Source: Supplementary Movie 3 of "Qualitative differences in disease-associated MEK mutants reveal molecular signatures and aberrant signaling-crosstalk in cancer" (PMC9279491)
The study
MEK1 phosphorylates and activates ERK, which can move between cytoplasm and nucleus. The authors compare MEK1 point mutants found in cancers with those found in RASopathies (congenital developmental disorders), using biochemistry, crystallography, cultured human cells, gene expression and mouse xenografts.

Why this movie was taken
It is one of three matching films of HEK293 cells stably expressing HA-tagged MEK1: wild type (Movie 1), the RASopathy mutant F53S (Movie 2) or the cancer mutant K57N (Movie 3, this one). The cells also stably express ERK1-GFP (green), which reports where ERK1 is in the cell; there is no separate nuclear marker. Cells were stimulated with EGF (5 ng/ml), a growth factor that switches on ERK signalling. Single panel, fluorescence time-lapse, one frame every 90 s for 30 min (21 frames); the clock at bottom right reads minutes:seconds, 00:00 to 30:00. The exact moment of EGF addition relative to 00:00 is not stated. No scale bar is visible in the frames.

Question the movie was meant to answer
How is ERK1-GFP distributed between nucleus and cytoplasm in MEK1(K57N) cells, and does this change over time with EGF?

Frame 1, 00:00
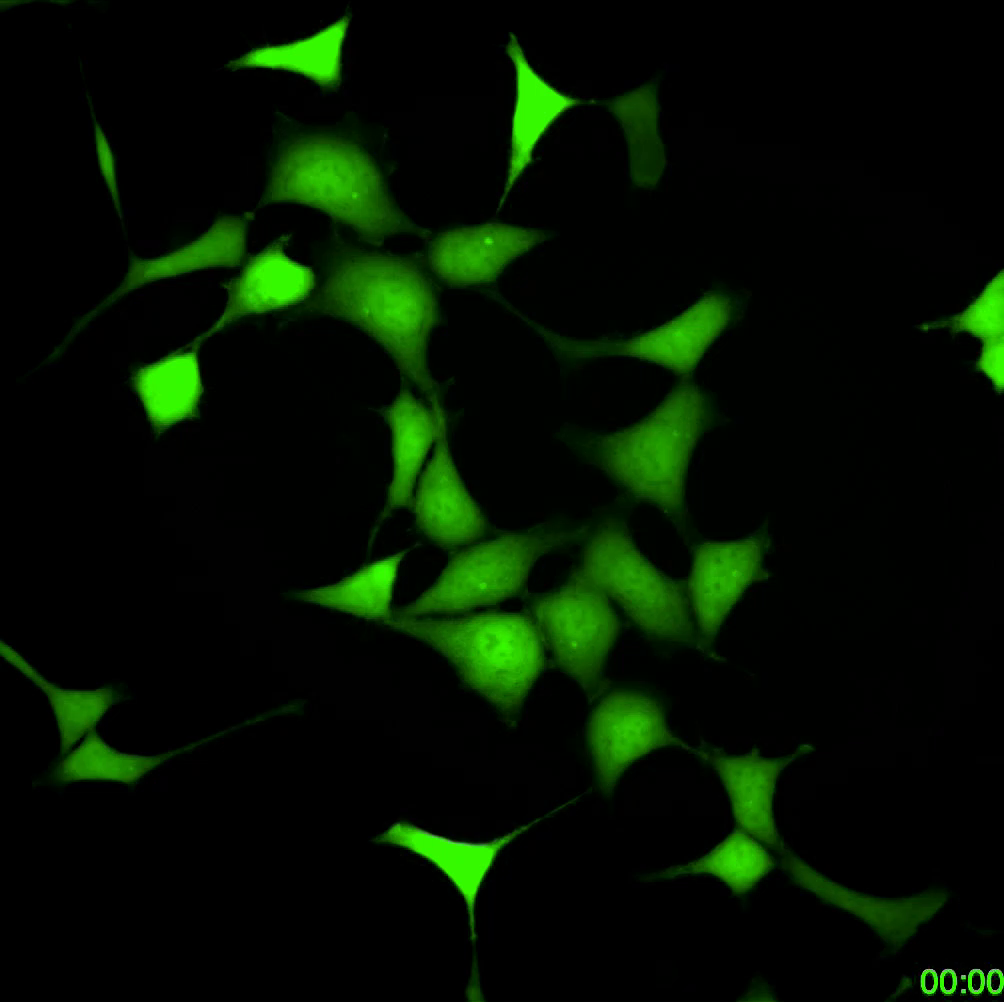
These HEK293 cells carry ERK1-GFP alongside the MEK1 mutant K57N, so the reporter shows where MEK1's substrate resides. From other work, in resting cells MEK binds ERK and, through its nuclear export signal, helps keep it cytoplasmic. EGF acts through its receptor, RAS and RAF to phosphorylate MEK, which phosphorylates ERK. ERK then loosens from MEK and typically accumulates in the nucleus within minutes. K57 lies in the helix that restrains MEK1's kinase domain, and cancer mutations there are known to raise activity with less need for RAF. The test is whether ERK1 still waits in the cytoplasm for EGF or is already nuclear.

At this first time point, ERK1 is not excluded from the nucleus. No cell with readable signal has a dark nucleus, and several flatter cells have a rounded central region as bright as or brighter than their cytoplasm, with small dim spots that are probably nucleoli. This fits ERK1 already partly released by an active MEK1, but the thicker cell centre also adds signal, overexpressed ERK1 may exceed MEK1's anchoring capacity, and EGF may already be present. ERK1-GFP levels vary widely between cells, and the brightest are saturated, hiding their nuclear-cytoplasmic ratio.

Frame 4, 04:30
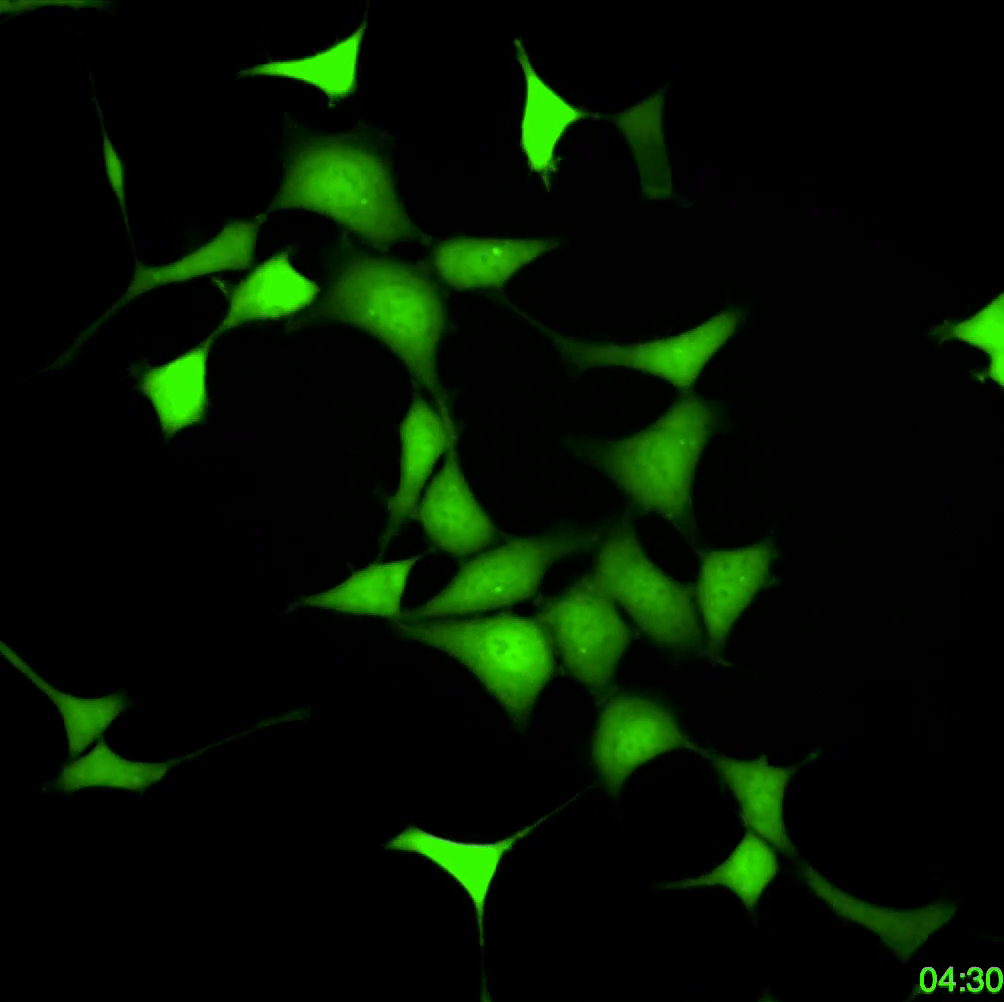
ERK1 stays spread through nucleus and cytoplasm, with no clear synchronous wave of nuclear entry across these cells. The flatter cells keep a centre at least as bright as their cytoplasm. In a few, the nuclear region and its dim, probably nucleolar, spots stand out slightly more by 04:30, which could be modest extra nuclear ERK1 or just a small change in focus or cell shape. In other cells EGF often drives ERK inward within 5 to 10 minutes, so a weak response here would fit ERK1 already partly released by K57N. Without the EGF addition time, a late start is equally possible.

One very bright cell, meanwhile, withdraws its long tail: the tail thins while small spiky protrusions form near its base, and by 04:30 only a short stub remains. Adhesions at the tip probably let go while actomyosin pulled the tail in. ERK can promote adhesion turnover, but a single cell doing this could be ordinary motility.

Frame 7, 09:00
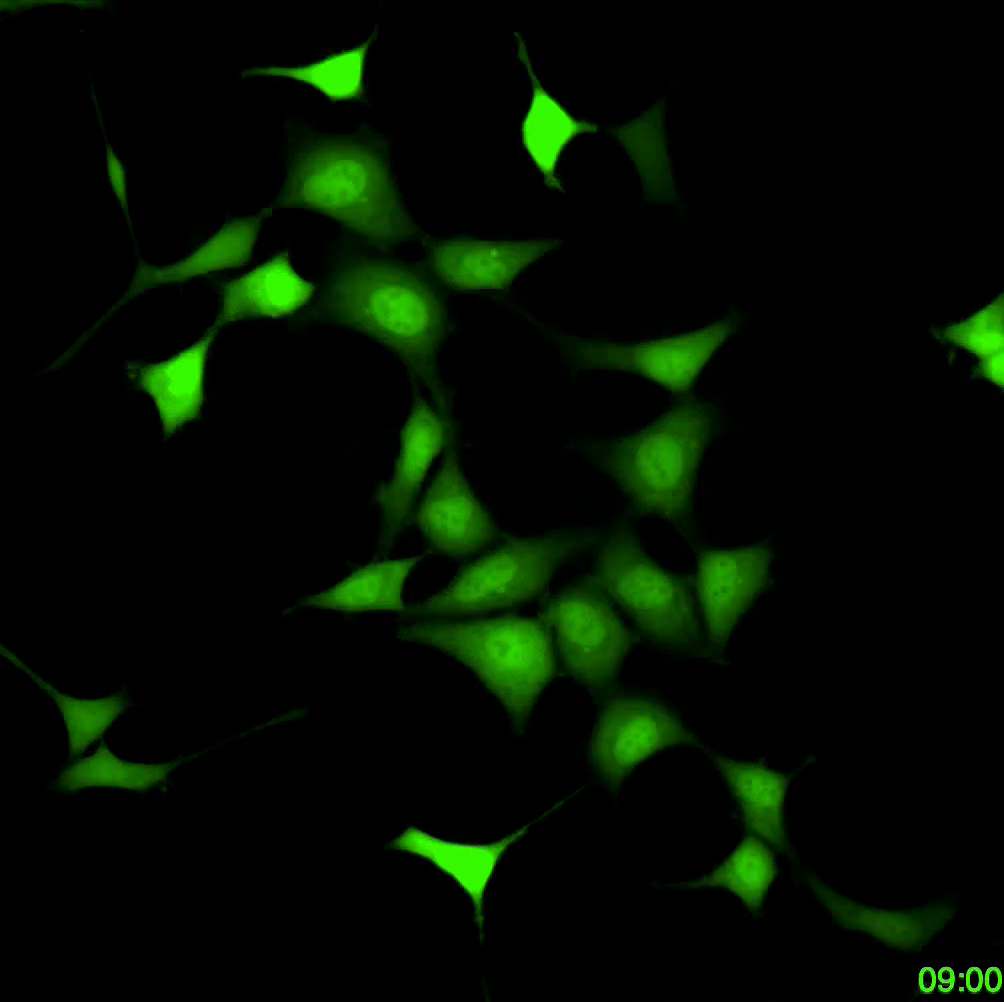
ERK1 now concentrates in the nuclei of many cells almost in unison. At 06:00 nuclei are only about 1.3 times as bright as the adjacent cytoplasm; by 07:30 that ratio is near 1.7 in the flatter cells, with dim, probably nucleolar, spots, and it holds at 09:00. This fits EGF acting through RAF and MEK1: from other work, phosphorylated ERK is released from its cytoplasmic anchors and carried through the nuclear pores by importin 7 [PMC6429060], where it can reach transcription factors. In the matching wild-type and F53S films, initially dark nuclei fill in the same window, mainly between 04:30 and 07:30, so a shared EGF response is probable. The earlier idea of a weak response because K57N had already released ERK1 now looks less likely; a sizeable pool was evidently still free to move inward.

The size of the step is less certain. Small puncta lose up to half or more of their contrast and cell margins blur slightly, so focus shifted too, and every unsaturated cell dims by roughly a fifth, so the dimmer cytoplasm is not simply ERK1 leaving it. Yet cytoplasm close to the nucleus gains no brightness over cytoplasm slightly farther out, as greater weight on thick regions would predict. Thin or saturated cells remain unreadable.

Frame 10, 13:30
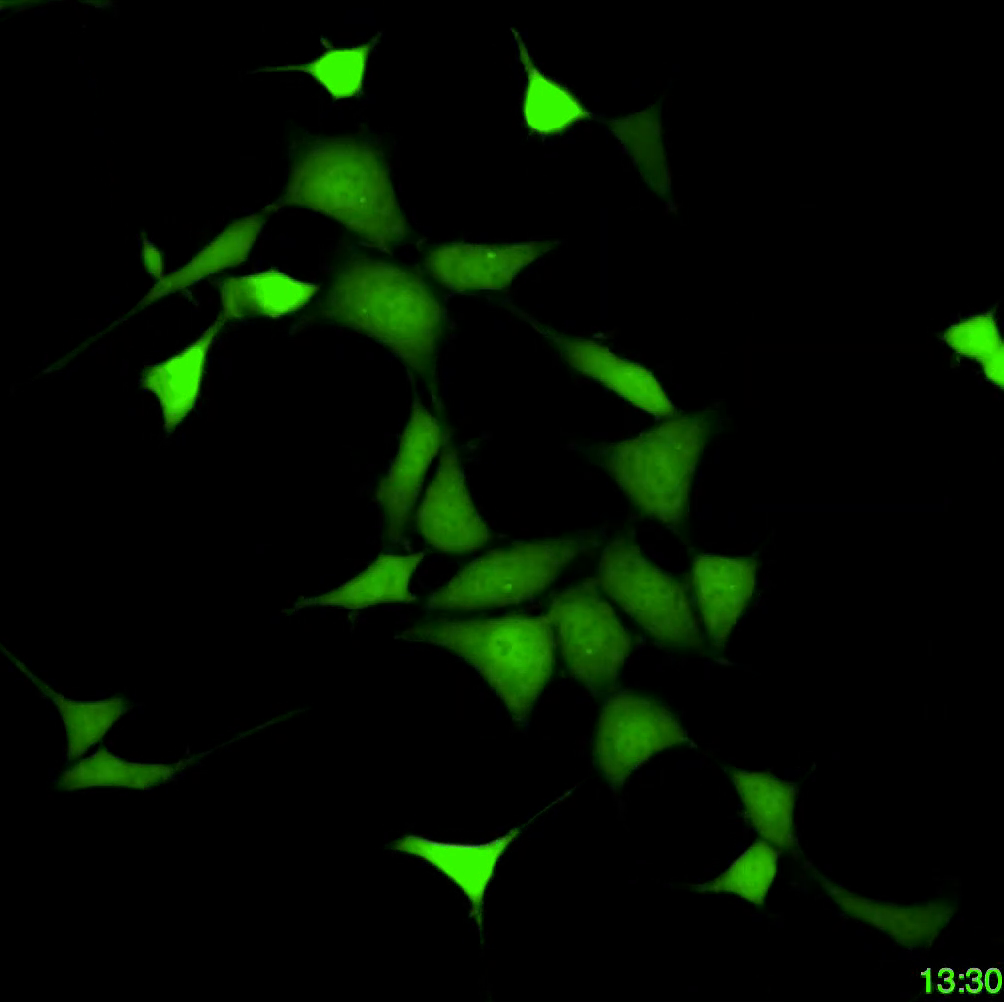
ERK1 leaves the nuclei of most flatter cells almost as abruptly as it appeared to enter. The nucleus-to-cytoplasm ratio drops from about 1.6 at 09:00 to 1.4 at 10:30 and is back near its starting 1.3 by 13:30, with only faint nuclear outlines and dim, probably nucleolar, spots. One cell in the central cluster still shows a clear nucleus.

A real pulse fits: in other cells, phosphatases and negative feedback onto RAF and the receptor dephosphorylate ERK, and MEK helps carry it out. Its brevity and synchrony do not argue against this, because wild-type cells filmed the same way fill their nuclei by 06:00 to 07:30 and most are visibly darker there again by 10:30 to 13:30. In the F53S film the nuclei stay filled longer, so K57N here resembles wild type in timing. Focus still shares in both steps: puncta that faded as nuclei brightened partly recover, and margins sharpen by 12:00. The change was probably ERK1 traffic exaggerated by focus, in an amount I cannot separate.

Meanwhile, several cells retract protrusions: one very bright cell rounds up, another becomes a spindle, and a small thin cell pulls in its long process after 12:00, probably through adhesion release and actomyosin contraction.

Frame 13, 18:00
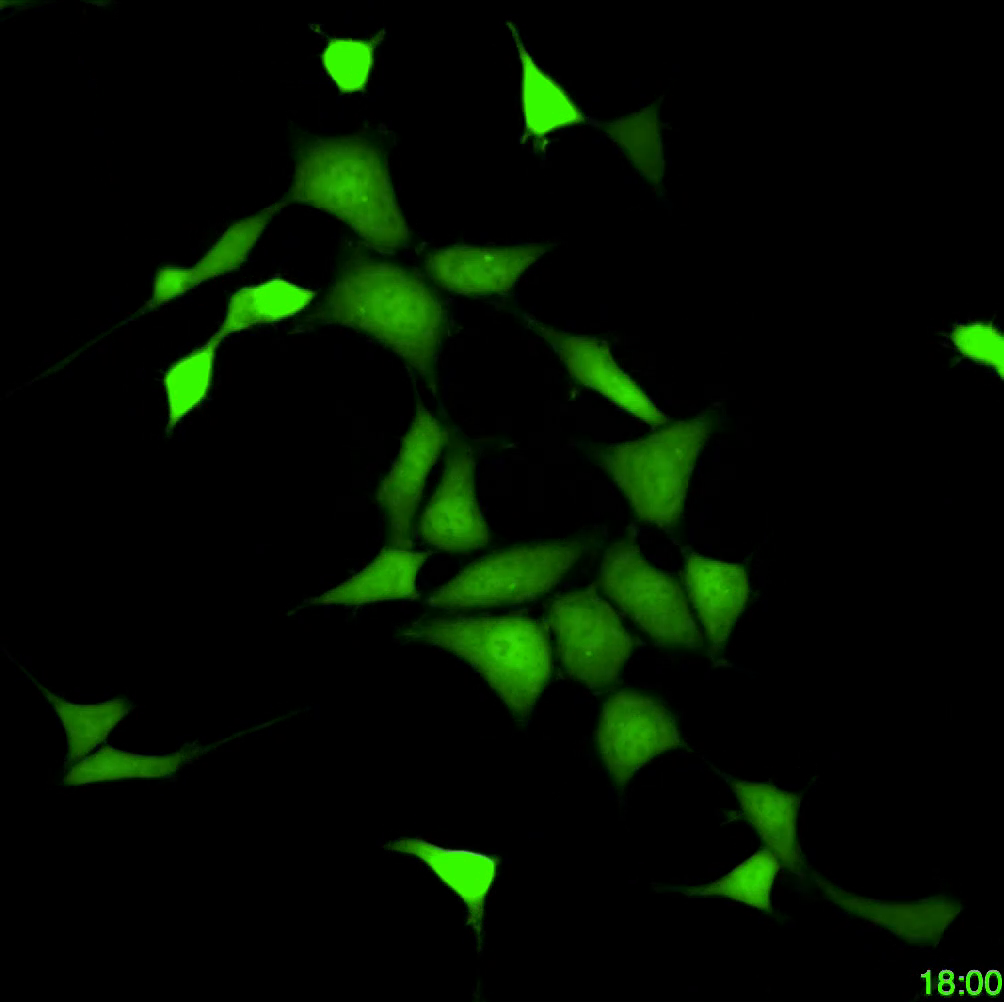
ERK1 stays in both compartments, with no second collective shift: in most flatter cells the nucleus remains about 1.3 times as bright as the adjacent cytoplasm from 13:30 to 18:00. Only two nuclei clearly sharpen by 16:30, the one in the cell beside the two large upper cells slightly and the one in the teardrop-shaped cell above the central cluster strongly, from about 1.3 to 1.6. Its neighbours do not follow and cell margins stay equally sharp, so a focus change is unlikely. That cell also narrows toward its neck and gathers around its nucleus, so greater thickness could explain the contrast; a private second import of ERK1 is equally possible. Elsewhere ERK1 probably keeps shuttling, with import and export near balance; the static pattern cannot show whether K57N keeps it phosphorylated.

Shape changes are clearer. The bright cell below the cluster draws in its long process by 15:00, the uppermost bright cell loses its side tail by 18:00, and the small thin cell becomes compact against its spindle-shaped neighbour. Adhesion release and contraction probably drive these, but their link to MEK1 activity is untested here.

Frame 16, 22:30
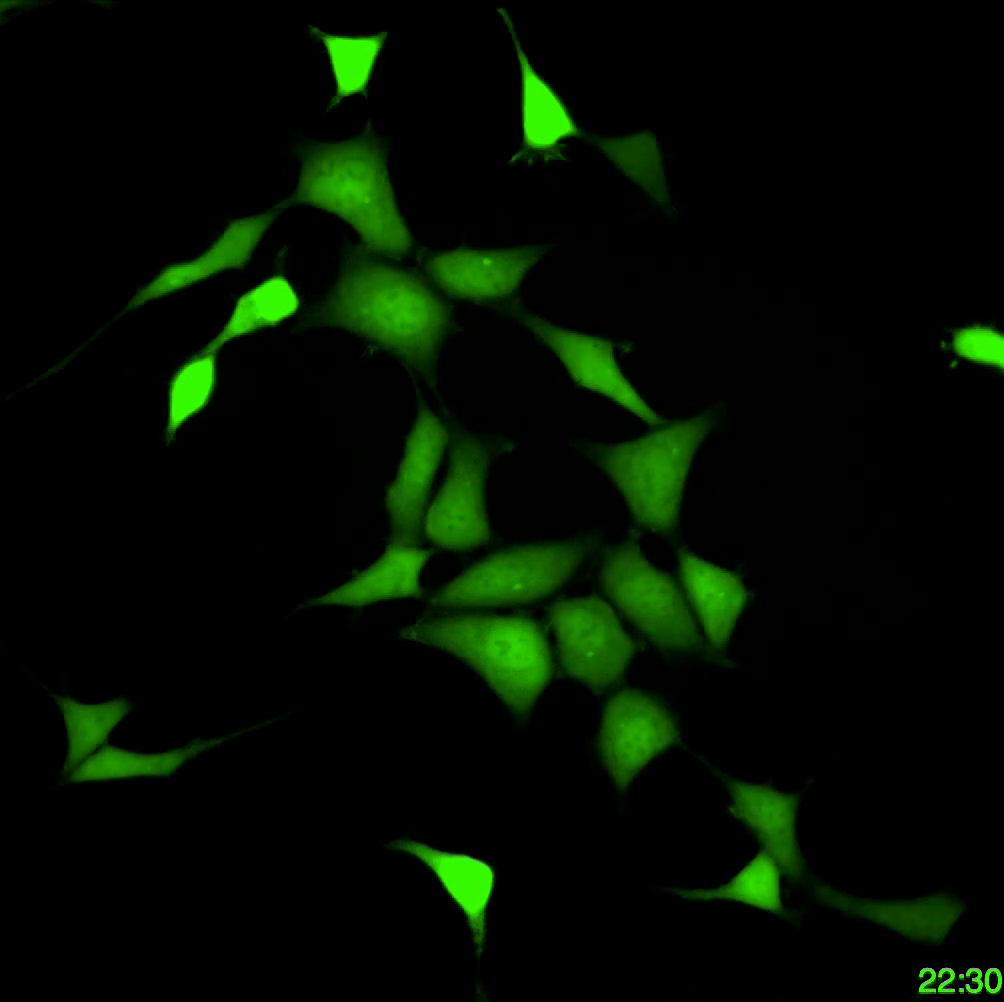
ERK1 remains in both compartments, with no new collective entry or exit between 18:00 and 22:30. Its near-even distribution has now lasted about ten minutes, consistent with balanced import and export, though the reporter cannot tell phosphorylated from unphosphorylated ERK1. The two large upper cells show slightly clearer nuclei from 21:00, but the change is small. The teardrop-shaped cell goes the other way: its neck widens and its nucleus becomes less distinct. This supports my suspicion that thickness contributed to its sharper nucleus earlier.

Several cells now re-extend after retracting. The uppermost bright cell changes from rounded to angular and puts out a short lower process, while its bright neighbour builds a fan of spikes along its base, probably actin-filled filopodia or retraction fibres. The small compact cell flattens along its spindle-shaped neighbour. Meanwhile, the bright cell left of the central large cell withdraws its pointed tip and rounds up there, while a thin process appears on its upper side. Local adhesion and actin turnover probably explain this mixed behaviour better than one synchronous EGF response.

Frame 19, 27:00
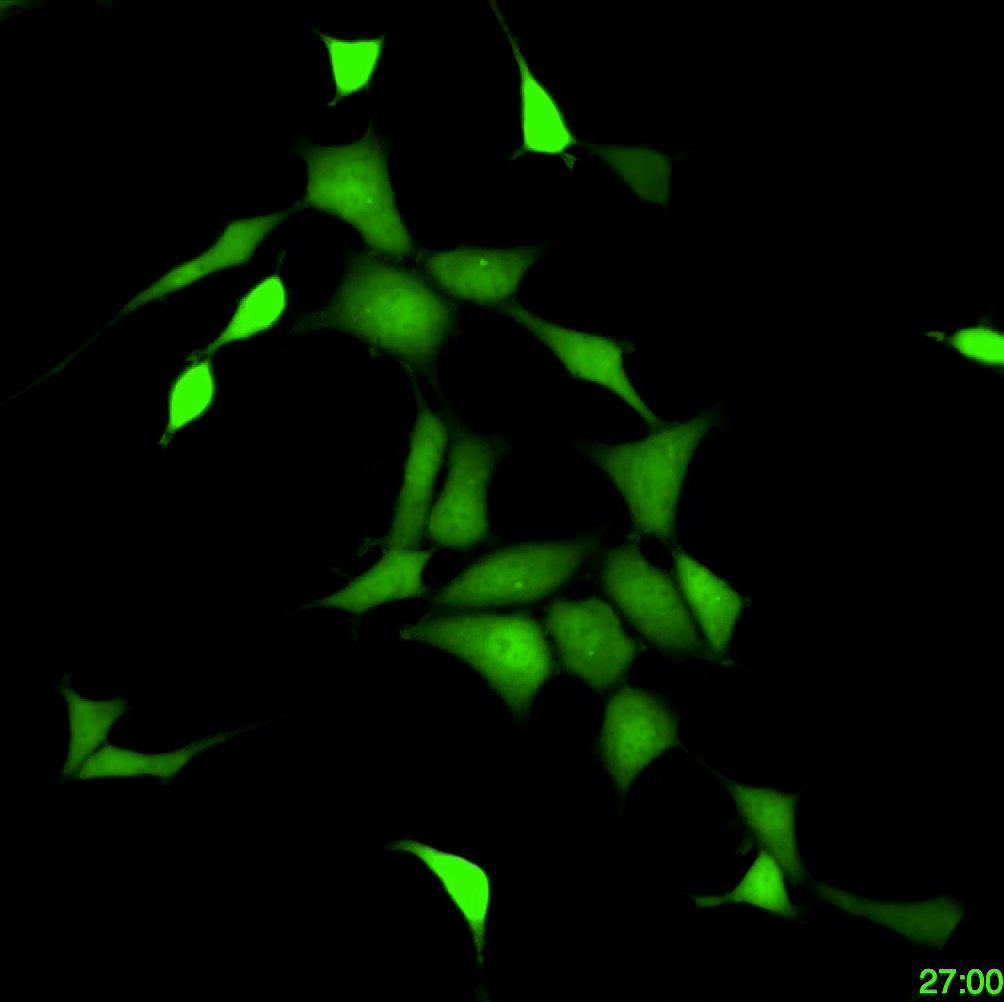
ERK1 still occupies both compartments, with no collective nuclear entry or exit through 27:00. The two large upper cells, whose nuclei had looked slightly clearer, lose some of that contrast while the puncta in the upper one sharpen. This repeats the earlier inverse pattern between puncta and nuclei, so a small focus change explains it at least as well as ERK1 export. The persistent near-even distribution fits continued shuttling, but it does not reveal how much ERK1 is phosphorylated.

The cell margins remain active. The upper bright cell's fan of spikes is reduced to two short processes by 25:30 without its base pulling back, making short-lived filopodia more likely than retraction fibres. Its dim neighbour draws in its lower tip, and the bright cell beside the central large cell changes from a rounded end to a taper toward its thin upper process. Lower down, a bright cell shortens its tail into a thicker stub, probably by adhesion release and contraction. These uncoordinated changes look more like ordinary motility than a shared EGF response.

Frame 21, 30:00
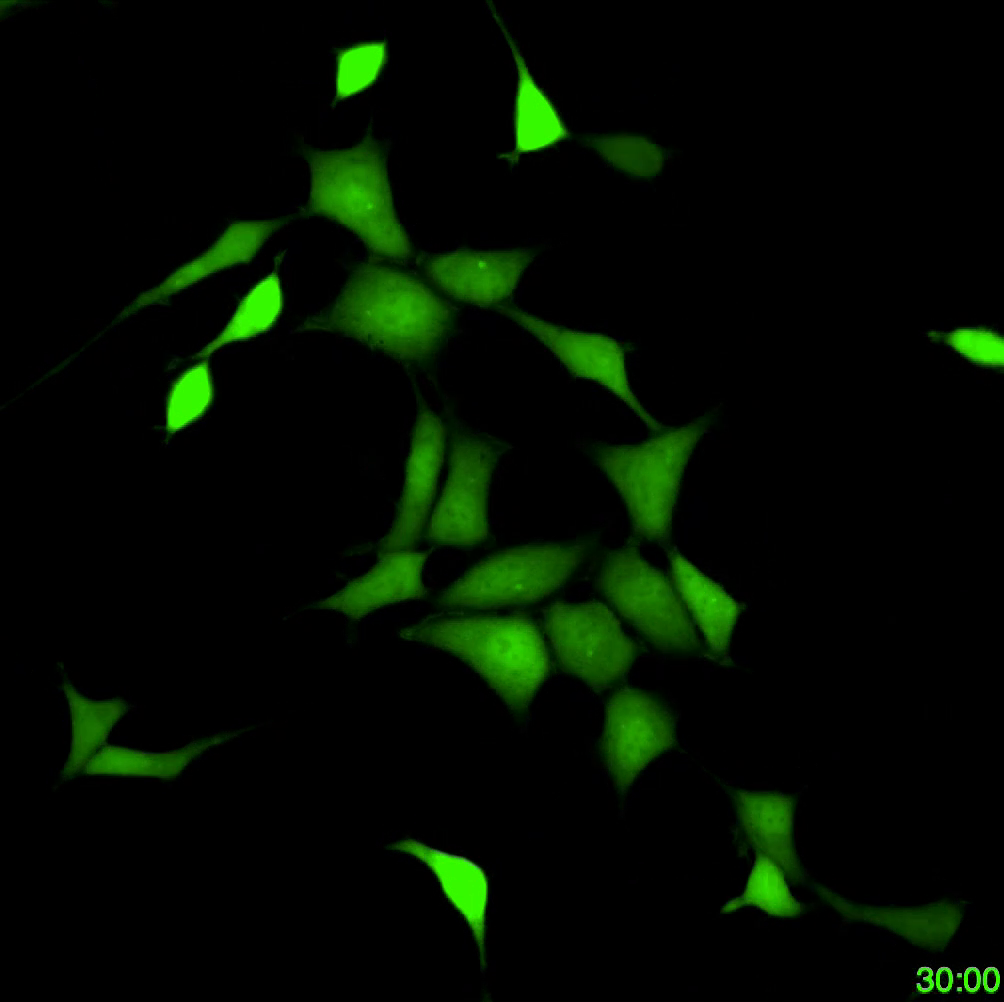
ERK1 ends the film as it has spent most of it, spread through nucleus and cytoplasm, with no collective entry or exit between 27:00 and 30:00. Nuclei of flatter cells are still about 1.3 times as bright as the cytoplasm beside them, the same as at 00:00. Apart from the pulse at 07:30 to 09:00, this film shows no lasting relocation. The matching films set K57N apart mainly by its resting state: wild-type and F53S cells begin with clearly dark nuclei, whereas no readable K57N cell does. That fits K57N already weakening the cytoplasmic hold on ERK1, probably by keeping some of it phosphorylated. EGF given well before 00:00 is a poorer explanation, since the pulse comes only slightly after the one in wild type. Excess reporter over MEK1 remains possible, because very bright ERK1-GFP cells can show nuclear signal without activation [PMC2585810].

Retraction dominates at the margins. The uppermost bright cell loses its side corner after 28:30 and becomes lozenge-shaped, the dim cell beside the other upper bright cell rounds from angular to oval, and the lower cell with a thick stub shortens it further. Adhesion release and contraction probably drive this. Small dark spots at the central large cell's edge may be vesicles excluding ERK1-GFP, though their identity is untested.

